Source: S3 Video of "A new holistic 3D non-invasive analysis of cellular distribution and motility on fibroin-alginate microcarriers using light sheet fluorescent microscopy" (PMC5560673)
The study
The authors seed human bone marrow mesenchymal stem/stromal cells (MSCs) onto alginate microcarriers (beads averaging about 400 µm across) coated with silk fibroin, image whole live beads by light sheet microscopy, and follow single cells with their own tracking software, F-Tracker3D.

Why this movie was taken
It is one of two time-lapses made at different times after seeding, here day 3 (the other is day 1). It shows one microcarrier in a single panel. Green is Calcein-AM, which labels live cells. The beads are held in agarose in medium at 37°C and 5% CO2. One z-stack (2 µm steps) was taken every 30 min for 10 h, 21 stacks in all; each frame is probably a maximum intensity projection. The clock reads hr:min from the start of imaging, not from seeding. The coloured lines at the end, where no clock is printed, appear to be tracks of four relatively isolated cells. No scale bar.

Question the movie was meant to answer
How, if at all, do MSCs move on the microcarrier over 10 h at this stage of culture?

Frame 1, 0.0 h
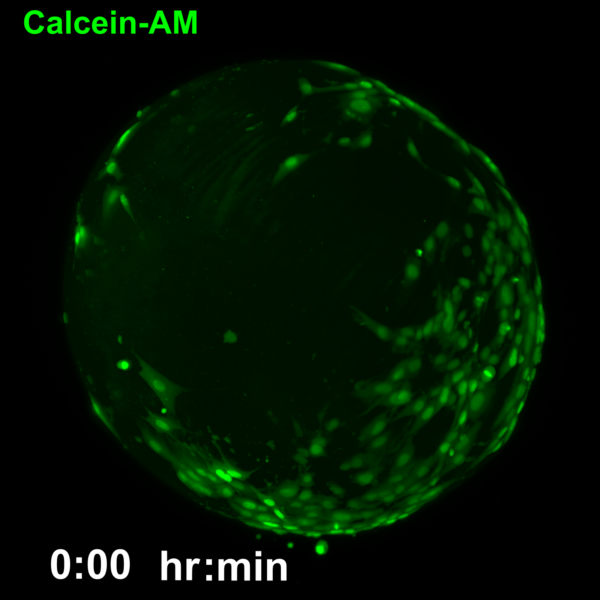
Human mesenchymal stromal cells are living on a curved bead whose alginate core offers mammalian cells little to grip. The fibroin coat makes it adhesive, probably with help from proteins adsorbed from the medium. Cells with active esterases and intact membranes convert Calcein-AM to a fluorescent product and retain it, so the signal marks living cytoplasm and is strongest where the cell body is thick. On adhesive surfaces, MSCs generally crawl by extending actin-driven protrusions, anchoring them through integrins and pulling the rear forward. The experiment asks whether they do this here at day 3, and whether crowding restricts it.

At the start, the population is alive, attached and very unevenly spread. A dense, continuous band of elongated cells covers one side and curves round the lower rim, many lying roughly parallel to their neighbours, while much of the facing surface is bare. This could reflect uneven seeding, local proliferation or migration; one frame cannot say which. Cells bordering the bare area extend tapered processes onto it, and a few isolated cells are broad or spindle-shaped, with room to move. A few compact, bright, rounded cells may be dividing, weakly attached or detaching. Movement itself can only be judged from later frames.

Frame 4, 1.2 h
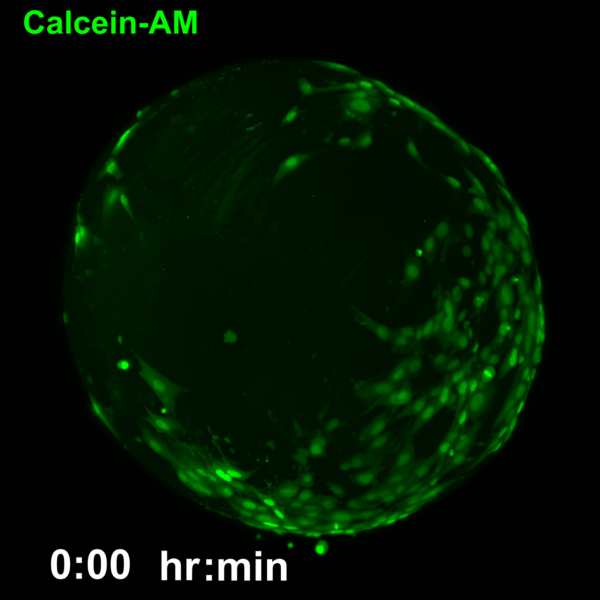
No biological time has passed: the clock still reads 0:00 and every cell is the same as before, so this stillness says nothing about whether the cells can move.

During the hold, the authors briefly number four cells, presumably those they track. All four lie in sparsely populated areas. Cells 1 and 2 are spindle-shaped neighbours bordering bare fibroin. Number 3 sits beside a broad cell close to the crowded rim, and number 4 beside a pair of tapered cells in the small group on the opposite flank. The elongated shapes of 1 and 2 suggest a front-rear axis, but shape alone cannot show which end leads or whether they are crawling.

Isolated cells are easier to follow and have open surface around them. In the dense band, contact with neighbours could restrict or redirect crawling, so these four may not represent the whole population.

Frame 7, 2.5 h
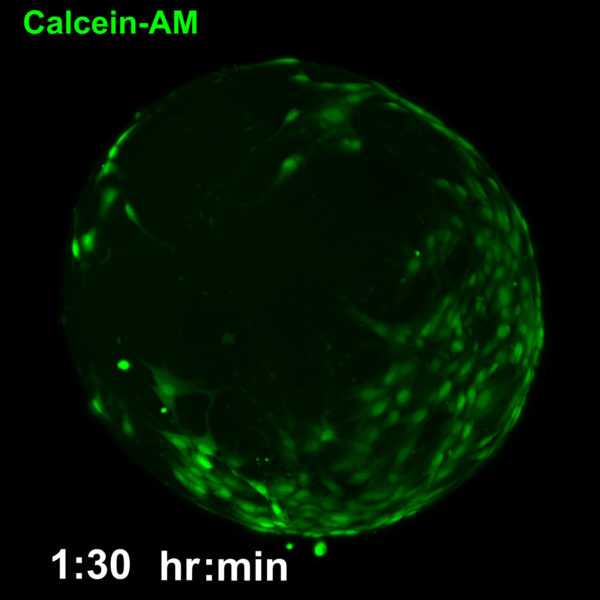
The cells are alive to the fibroin and actively crawling: within 1.5 h they have reshaped and shifted in different directions, while a faint fragment on the bare surface stays put, which argues against the bead simply rotating. A broad cell by the lower flank, next to a compact bright cell and separate from the numbered four, sends a long process over bare fibroin, and this then branches. Two bright neighbours at the band edge shift toward it, and one raises a thin extension that appears to meet the branch, though a projection cannot prove contact. Actin-driven protrusion, adhesion and myosin contraction probably underlie this.

On the opposite flank, one tapered cell of the pair beside number 4 separates from its partner with a long process pointing over open surface. A spindle cell between the upper group and the dense band appears to move toward the band. The spindle-shaped pair numbered 1 and 2 barely changes position, although both cells hold out long, fine processes, so open space alone does not ensure travel. Within the band, cells rearrange too, but crowding makes individual identities uncertain.

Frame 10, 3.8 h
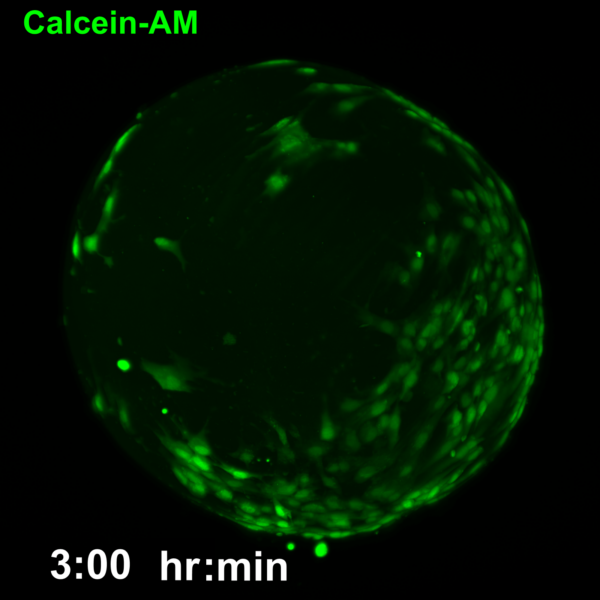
The crawling cycle now runs to completion in one cell. On the opposite flank, the tapered cell numbered 4 advances its body along the long process it had laid over bare fibroin, and the process shortens as the body closes in. The process was therefore leading, probably anchored at its tip while myosin contraction brought the rear forward.

Protrusion does not guarantee travel. The broad lower-flank cell loses its branch within 30 min, as its neighbour's thin extension also disappears, and it becomes tapered with little net displacement. Contact-triggered retraction is possible, but so is failed adhesion.

In the upper group, the broad, spread cell that carried number 3 moves away from the rim until it overlaps spindle cell 2. Cell 1, nearly stationary before, shifts over open surface and shortens, so its earlier pause was temporary. At the band edge, one bright cell extends a process over bare fibroin while its body barely moves. The bare area remains mostly unfilled, and the compact, rounded bright cell beyond the broad lower-flank cell stays put.

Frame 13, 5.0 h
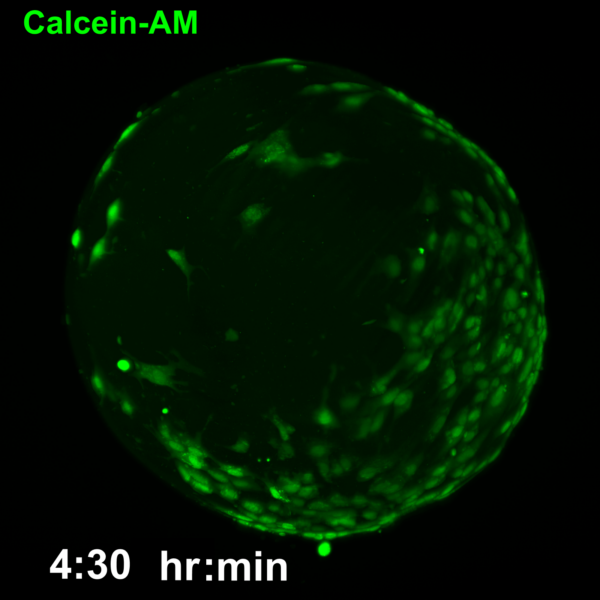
The isolated cells keep crawling, repeating the protrude-then-pull cycle with fresh polarity decisions. Cell 1 lays a long, thin process over bare fibroin within 30 min, then its body follows in that direction as the process shortens and the cell broadens. Probably the tip anchored and contraction hauled the body forward. Beside it, spindle cell 2 slides out from under the broad cell 3 behind its own tapered front, still touching the broad cell's edge by 4:30; their overlap has not held it in place.

The tapered cell 4 on the opposite flank is slower: its process lengthens and branches, while its body edges after it. Near the flank rim, a rounded cell loses its side process and becomes a spindle tapering another way, suggesting a polarity switch.

The broad lower-flank cell shifts away from the dense band, toward the compact bright cell, which remains still. At the band edge, one cell moves outward while another's process withdraws, possibly leaving a fragment. Local exploration therefore continues without a coordinated advance.

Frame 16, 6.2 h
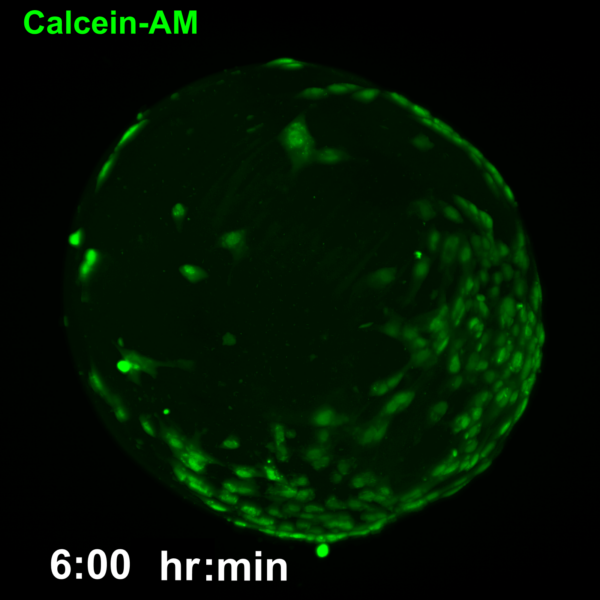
The isolated cells show that crawling can be fast and persistent on open fibroin. Spindle cell 2 leaves the broad cell 3 behind a tapered front, covers most ground between 5:00 and 5:30, then shortens into a compact body whose remaining process still points forward. If this bead is about 400 µm across, it travels roughly 70 µm in 1.5 h, about 34 µm of it in that single half hour. The broad cell moves the opposite way, drawing out a tail that is gone by 6:00, as expected when rear adhesions release.

Cell 1 advances more slowly behind a forward process. The tapered flank cell 4 loses its long process, broadens and turns its front, so polarity remains adjustable. Two nearby flank cells converge until they overlap, one rounding on the way.

The broad lower-flank cell reaches the compact bright cell, which does not move, and extends a process back over bare fibroin. Gaps open within the lower band, suggesting that crowded cells also rearrange, though the bare area is still not filled collectively.

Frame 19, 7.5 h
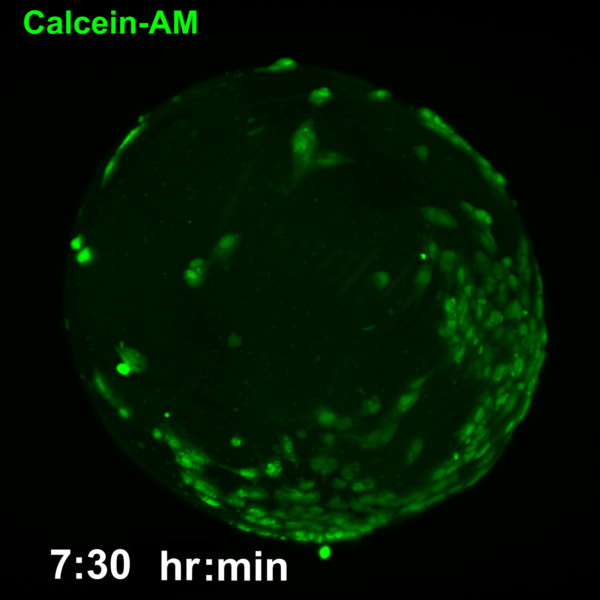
Contraction now outweighs spreading: much of the population pulls inward and clusters instead of filling the bare fibroin. A wedge of cells at the dense band's edge narrows until 7:00, then withdraws within 30 min into a compact group, retreating roughly 30 µm if the bead is about 400 µm across. The nearby fragment barely moves, so the cells gave way, not the bead. Probably myosin tension shared through cell-cell contacts overcame adhesion at the tip. Below the wedge, the gap widens, and a spindle cell remains drawn out toward the retreating group.

The upper-rim chain likewise splits into a rounded cell and compact clumps. The broad cell beside the still compact bright cell loses its long process and shortens. On the opposite flank, one isolated cell travels to another and overlaps it, while the earlier converging pair become rounded neighbours.

Retained calcein means these compact cells are still alive, but imaging stress could contribute to their rounding.

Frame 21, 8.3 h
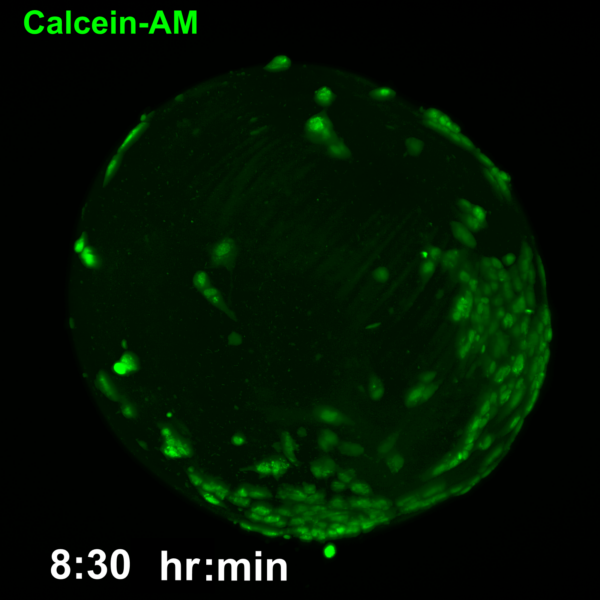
Contraction keeps breaking the sheet into tighter groups. Below the upper-rim chain, cells linking a bright cluster to the dense band draw into a thin strand by 8:00, and this parts by 8:30. The cluster rounds up on one side, while the band is left with a smooth, concave edge, as expected when tension outlasts a cell-cell link. A broad cell nearby turns and moves in beside the cluster. Cells along the lower flank likewise lose their bridge and gather into a separate clump, and the spindle cell facing the retreated wedge loses its forward process and shortens.

Crawling machinery is not shut down: the overlapped flank pair, cells 2 and 4, draws out into two bodies in line behind a new tapered process, so their rounding was reversible. The broad upper cell 3, by contrast, withdraws its long process and compacts.

Faint curved lines on the bare fibroin show more clearly, but the same lines lay in the same places at 0:00. They are therefore probably a standing feature of the coat or an optical shadow, and give no evidence that the contracting cells are newly wrinkling their substrate.

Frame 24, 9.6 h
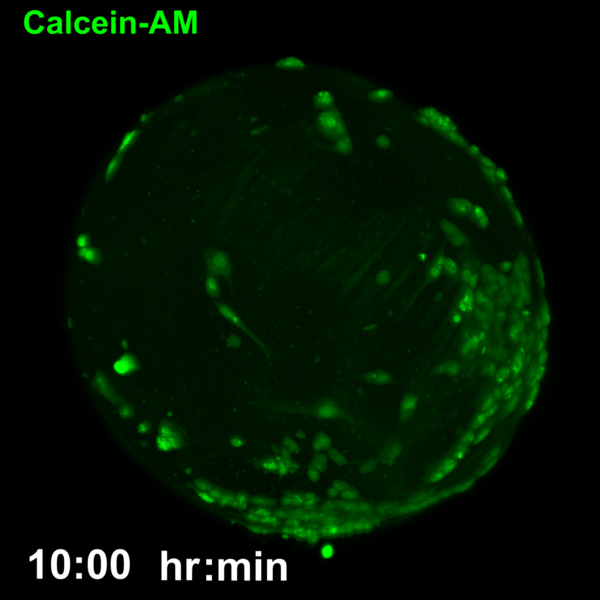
Contraction and crawling now run side by side, with isolated cells regaining polarity. The in-line flank pair separates: the front cell draws out a thin process over bare fibroin, mostly by 9:30, and its body follows, leaving a gap. Its partner shortens beside the neighbouring broad cell. Probably the leading tip anchored before the weaker cell-cell link gave way.

Facing the dense band, two adjoining cells part, one toward the band and one away, while the shortened cell beside them becomes a spindle again by 10:00. Another cell keeps a long, faint process without its body advancing.

Elsewhere tension persists. The lower band thins and splits further, and a rounded cell appears beside the lower-flank clump by 9:30, probably released from it. A rounded upper cell shifts about 20 µm by 9:00, then slows, so it may be weakly attached rather than crawling.

By 10 h the cells have moved extensively, but individually or in clusters, without covering the bare fibroin.

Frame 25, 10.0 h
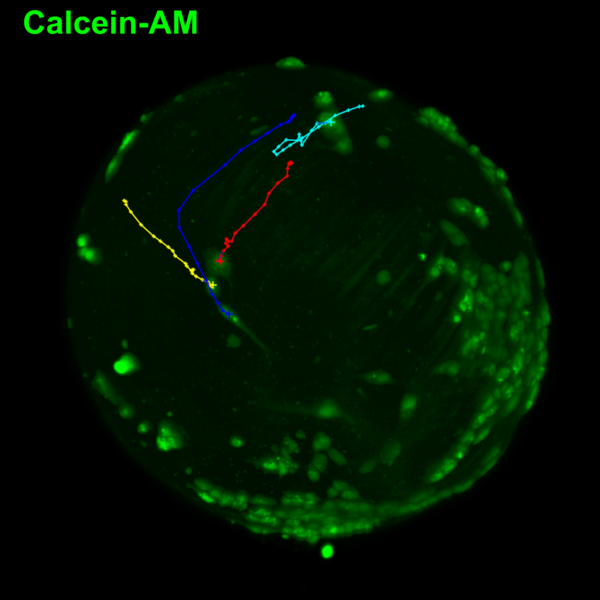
No further biological time passes: every cell holds its 10:00 position, and what is new is the tracks of cells 1 to 4, each marked as its number was and ending at a cross on a living cell. They show persistent but individual crawling. Cell 2, the upper spindle, turned once and travelled about 170 µm net if the bead is 400 µm across, with its longest 30 min steps before the turn. Its upper neighbour, cell 1, and the flank cell 4 each covered about 100 µm, both slowing near the end. Cell 3, the broad one, advanced about 85 µm along the upper surface, then doubled back to finish about 30 µm from its start, as a cell reversing its polarity would.

The front cell of the in-line pair therefore appears to be cell 2, which met and passed flank cell 4, although their overlap makes identities less certain. Three cells from different starts end close together; attraction, a substrate cue or chance could explain this. The tracks omit the dense band, so they represent sparse cells only.

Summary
Human MSCs grip the bead's fibroin coat and crawl by a protrude-then-pull cycle, presumably actin protrusion, integrin anchoring and myosin-driven retraction. At 0:00 live, calcein-retaining cells form a dense band on one side, and few occupy the bare surface. By 1:30 cells have reshaped and shifted in different directions while a surface fragment stays put. Later, bodies advance along processes laid over bare fibroin. Isolated cells travel persistently but can pause, turn or reverse; the fastest, cell 2, covers most ground between 5:00 and 5:30.

Gaps open in the lower band by 6:00, and from about 7:00 the balance shifts clearly toward contraction. A wedge of the band retracts by 7:30, a strand linking two groups parts by 8:30, and cells compact into separate clumps. Some isolated cells still crawl, and a few regain elongated shapes by 10:00. Shared tension through cell-cell contacts probably overcame adhesion to fibroin, although stress from imaging could have contributed.

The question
MSCs do move on day 3, mostly as individuals and without filling the bare surface together. The movie answers clearly for isolated cells: the displacements at 1:30, 6:00 and 8:30 agree with the final tracks. If the bead is 400 µm across, cell 2 ended roughly 170 µm and cells 1 and 4 roughly 100 µm from their starts, while cell 3 went out about 85 µm and doubled back. Projection probably underestimates travel over the curved surface.

The answer is partial for the population. Between 6:00 and 10:00 crowded cells mainly draw together, but individuals cannot be followed in the band. In the companion day 1 movie, sparse cells that start rounded spread and also travel, one roughly 150 µm net. One bead and four selected cells per day cannot show whether crowding slows movement.

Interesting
First, the spread band separates into compact groups after about 7:00. This could mean that cell-cell tension beats adhesion to fibroin, an early step toward aggregation, or that the cells are stressed. The day 1 cells, imaged on the same 30 min schedule, mostly stay spread or elongated to 10:00, so the schedule alone does not force compaction; but they are sparser, and their dye and light dose may differ. On similar fibroin-alginate beads, adipose-derived MSCs almost completely covered the surface by day 3 (PMC5618478), so withdrawal here is not simply the expected next step. The compaction is clear; its cause is not. Low-dose myosin inhibition, stronger adhesive coatings and beads imaged only at the start and end would separate these.

Second, three tracked cells from different starts finish within about 50 µm of each other. Attraction, a local coating cue or chance could explain this; my confidence is low. Comparing many beads with simulated random walks, and mapping fibroin thickness, would test it.

Third, calcein looks smooth in most cells at 1:30 but speckled in the broad upper cell by 3:00, while it is still widely spread, and in many lower-band cells by 4:30, well before the wedge withdraws. Compaction is therefore not needed to produce it. Dye may be collecting in vesicles, perhaps as an early sign of stress, although fading cytoplasmic signal could expose existing structure; brightness appears evened out between frames, so dye loss cannot be judged. I am moderately sure of the change and unsure of its meaning. A lysosome marker, a death dye and reduced light exposure would help.

